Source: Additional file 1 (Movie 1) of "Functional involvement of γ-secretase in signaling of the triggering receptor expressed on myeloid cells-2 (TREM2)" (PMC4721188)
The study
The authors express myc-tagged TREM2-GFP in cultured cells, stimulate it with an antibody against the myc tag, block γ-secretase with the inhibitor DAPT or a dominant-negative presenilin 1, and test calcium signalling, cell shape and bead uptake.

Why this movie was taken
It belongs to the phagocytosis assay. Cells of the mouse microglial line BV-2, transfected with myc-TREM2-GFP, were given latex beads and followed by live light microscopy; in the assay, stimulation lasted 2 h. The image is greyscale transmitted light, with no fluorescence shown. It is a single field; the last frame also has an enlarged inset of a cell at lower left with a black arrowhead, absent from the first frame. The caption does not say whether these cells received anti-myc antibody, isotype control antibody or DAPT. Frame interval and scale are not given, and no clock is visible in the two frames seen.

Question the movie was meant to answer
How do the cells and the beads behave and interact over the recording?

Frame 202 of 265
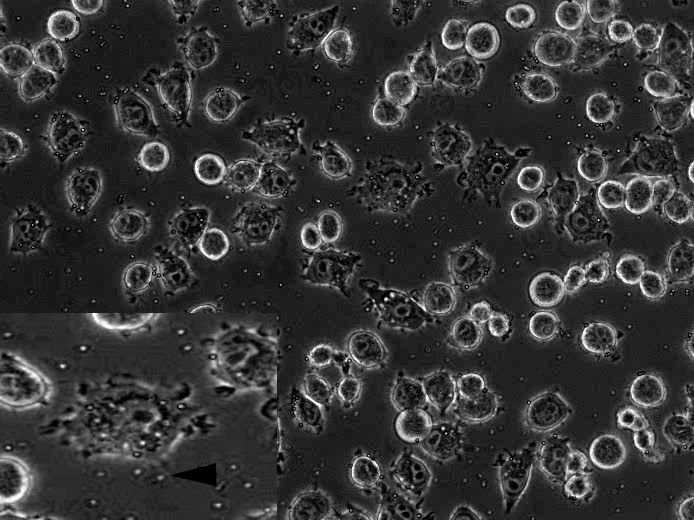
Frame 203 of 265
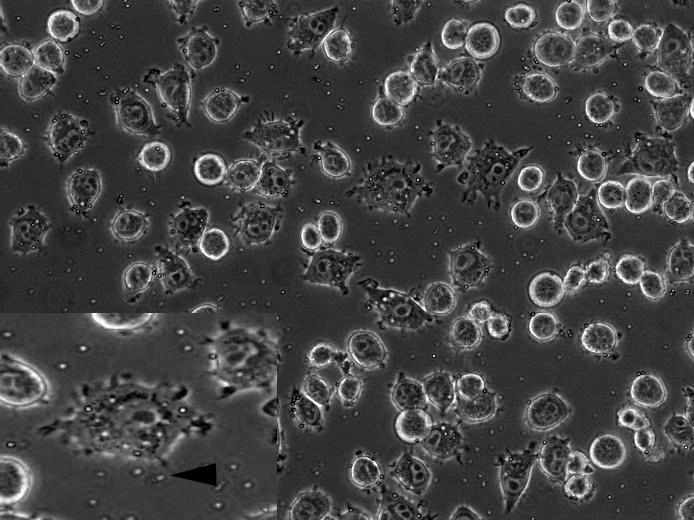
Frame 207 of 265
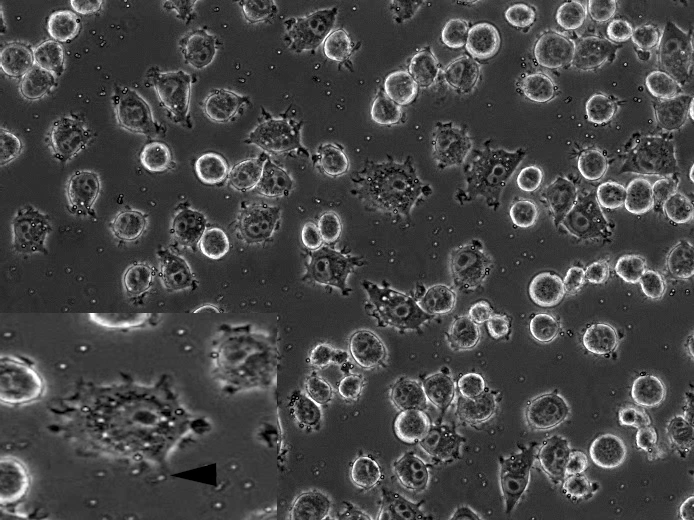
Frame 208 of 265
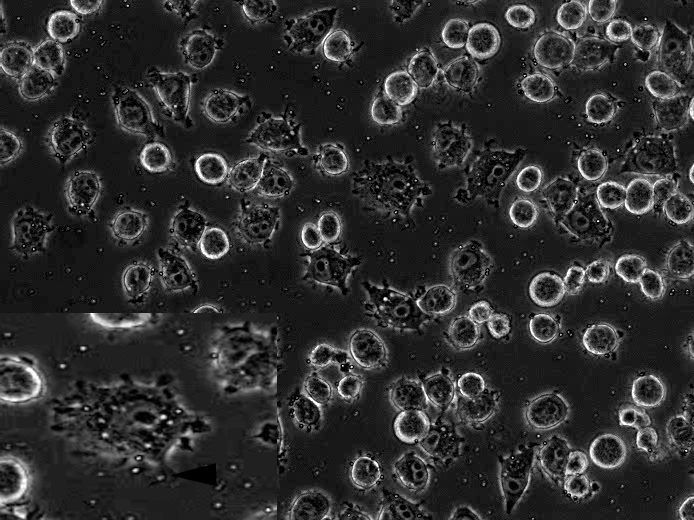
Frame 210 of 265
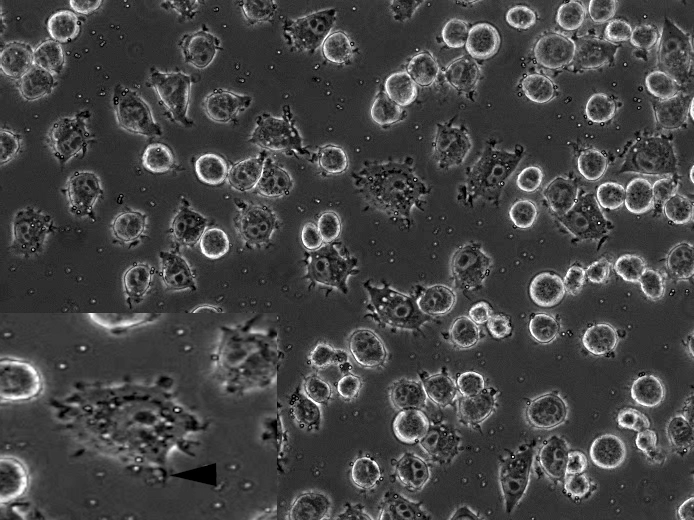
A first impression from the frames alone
Two neighbouring beads appear to be taken in together through adjoining cup-like folds. The cell extends a process to one bead by 207, builds dark folds at both beads by 210, and shows rounded, cup-like outlines side by side at 212. By 219 to 221 the grains lie inside the margin, below the nucleus. The earlier notes call this the best case of uptake, but the pairing is unusual. One corner may commit to several targets at once, either as independent cups or as one broad ruffle that engulfs a cluster. Closure of a phagosome is inferred, because beads on the upper surface would look similar.

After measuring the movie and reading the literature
One fold sweeps up several beads at once
In one recorded event, a microglial cell's ruffling corner gathers at least three resting beads within a few frames; two new grains stay with the cell while one grain is then seen outside, and actual swallowing is not shown.

Whether these beads were swallowed, and whether one cup or two took them, cannot be tested in this movie: it has no membrane marker and no label for beads left outside. What can be seen is one event in one cell.

Two beads lie still beside a spread BV-2 cell until frame 206. A process touches the arrowheaded bead, dark folds rise at both by 210-211, and adjoining curved outlines stand there at 212-213. The beads leave their places at 209 and 211. The un-enlarged cell shows the same; the inset is stretched 2.00 by 1.48, so its round shapes mislead.

The count of two is wrong. A third bead had settled against the arrowheaded one at 169-171 and rises with the fold. Two new grains are then inside the margin, while one grain lies outside at 223-225. It may be an escapee or a newly settled bead. Grains merge at 216-219 and the automatic track fails there, so nobody can say which bead it is. One inner grain tracks to the last frame; the other cannot be tracked separately from the older marginal grain.

I favour one burst of edge ruffling that sweeps up what lies there, at about 60%. A round fold forms alongside with no bead in it, and a fold like it reached the same bead at 180 and left it. Another cell swept three beads at 80-88, and they sat on its rim until about 115. That makes two clear group sweeps in two cells, and the second warns that sweeping is not swallowing.

Several measurements go against a wider claim. Of 31 departures with a resting neighbour within 20 px, 25 were without that neighbour. The three pairs that left together exceed a time-jittered expectation of 0.89 (P=0.037), but two of three, leaving out the event chosen beforehand, do not (P=0.21). One of those pairs was visibly sequential, and rates do not fall smoothly with distance. Excess grouping is therefore not established.

The paper plots beads per cell and shows the movie as phagocytosis; none of its three figures addresses grouping or escape. Simultaneous uptake of two targets by a macrophage is already published, as are ruffles that roll over particles and can retract. What remains is an example and a mild caution that beads at a cell's edge may not be independent counts. The treatment of these cells is unstated, so nothing follows about TREM2 or γ-secretase.

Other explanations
(a) Two independent cups coinciding by chance: about 30%. For: separate rounded outlines at 212-213 and no established excess of pairs. Against: bead-free round folds alongside, contiguous margin, stretched inset.
(b) Beads carried on the upper surface without closure, compatible with the main reading: about 40% for at least one retained grain. For: one grain is outside at 223-225; the other cell's three beads stayed on its rim for about 25 frames. Against: one inner grain holds its place from 223 to 265, which is not decisive.
(c) One inner grain is an older vesicle: about 15%. An older grain near inset (143,445) is separate from L and A through 210-218, but grains merge at 216-219.
(d) The grain outside at 223 is a newly settling bead, not an escapee: about 35%. For: a dark-ringed look like the settling bead at 170. Against: a faint grain at the rim at 220-222, the balance of four grains, and about 0.2% chance of landing within 10 px in 5 frames if 0.52 arrivals per frame settle uniformly. The balance argument is weakened by the possible fifth spot.
(e) Exposure, focus or compression artefact: below 3%.

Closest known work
Nearest opened: PMC1564038. Two zymosan particles placed on opposite sides of a macrophage within 10 s were taken up simultaneously (one shown plus six more experiments); a delay above 47 s made uptake sequential. Same: one phagocyte, two targets at once. Differs: optical tweezers, opposite sides, zymosan.
PMC7948798 (opened): ruffles roll over red cells to form cup-like structures and can retract; such uptake largely needs ITAM adaptors including DAP12. Same: ruffle capture. Differs: opsonised red cells; grouped targets not in the passages read. PMC8191298 (opened) comments on it.
PMC11596049 (opened): macrophages engulf joined bead clusters; cites a 450 nm limit within which two beads enter together. Differs: bonded, IgG-coated.
PMC9674339 (opened): zebrafish microglia engulf one dying neuron at a time unless given two centrosomes. Differs: far larger targets.
PMC8355319 (abstract only): most macropinosomes form by collision of adjacent ruffles.
Left as new: only the example, free latex beads gathered by one ruffling corner of a BV-2 cell with one grain seen outside afterwards.

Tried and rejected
First bead-departure test: lost the known beads at 179 and 197, replaced. The replacement finds both at 209 and 211. Excess pairing: not established once this event is left out, P=0.21. Departure can mean capture, overrun or displacement, so it is not an uptake count. Automatic track of A past 219 and separate tracks of L and P after 223: failed, not used. Frame interval, bead size and scale: not available. In the literature searches no direct report of group bead capture by microglial ruffles was seen; search was limited to titles and abstracts.

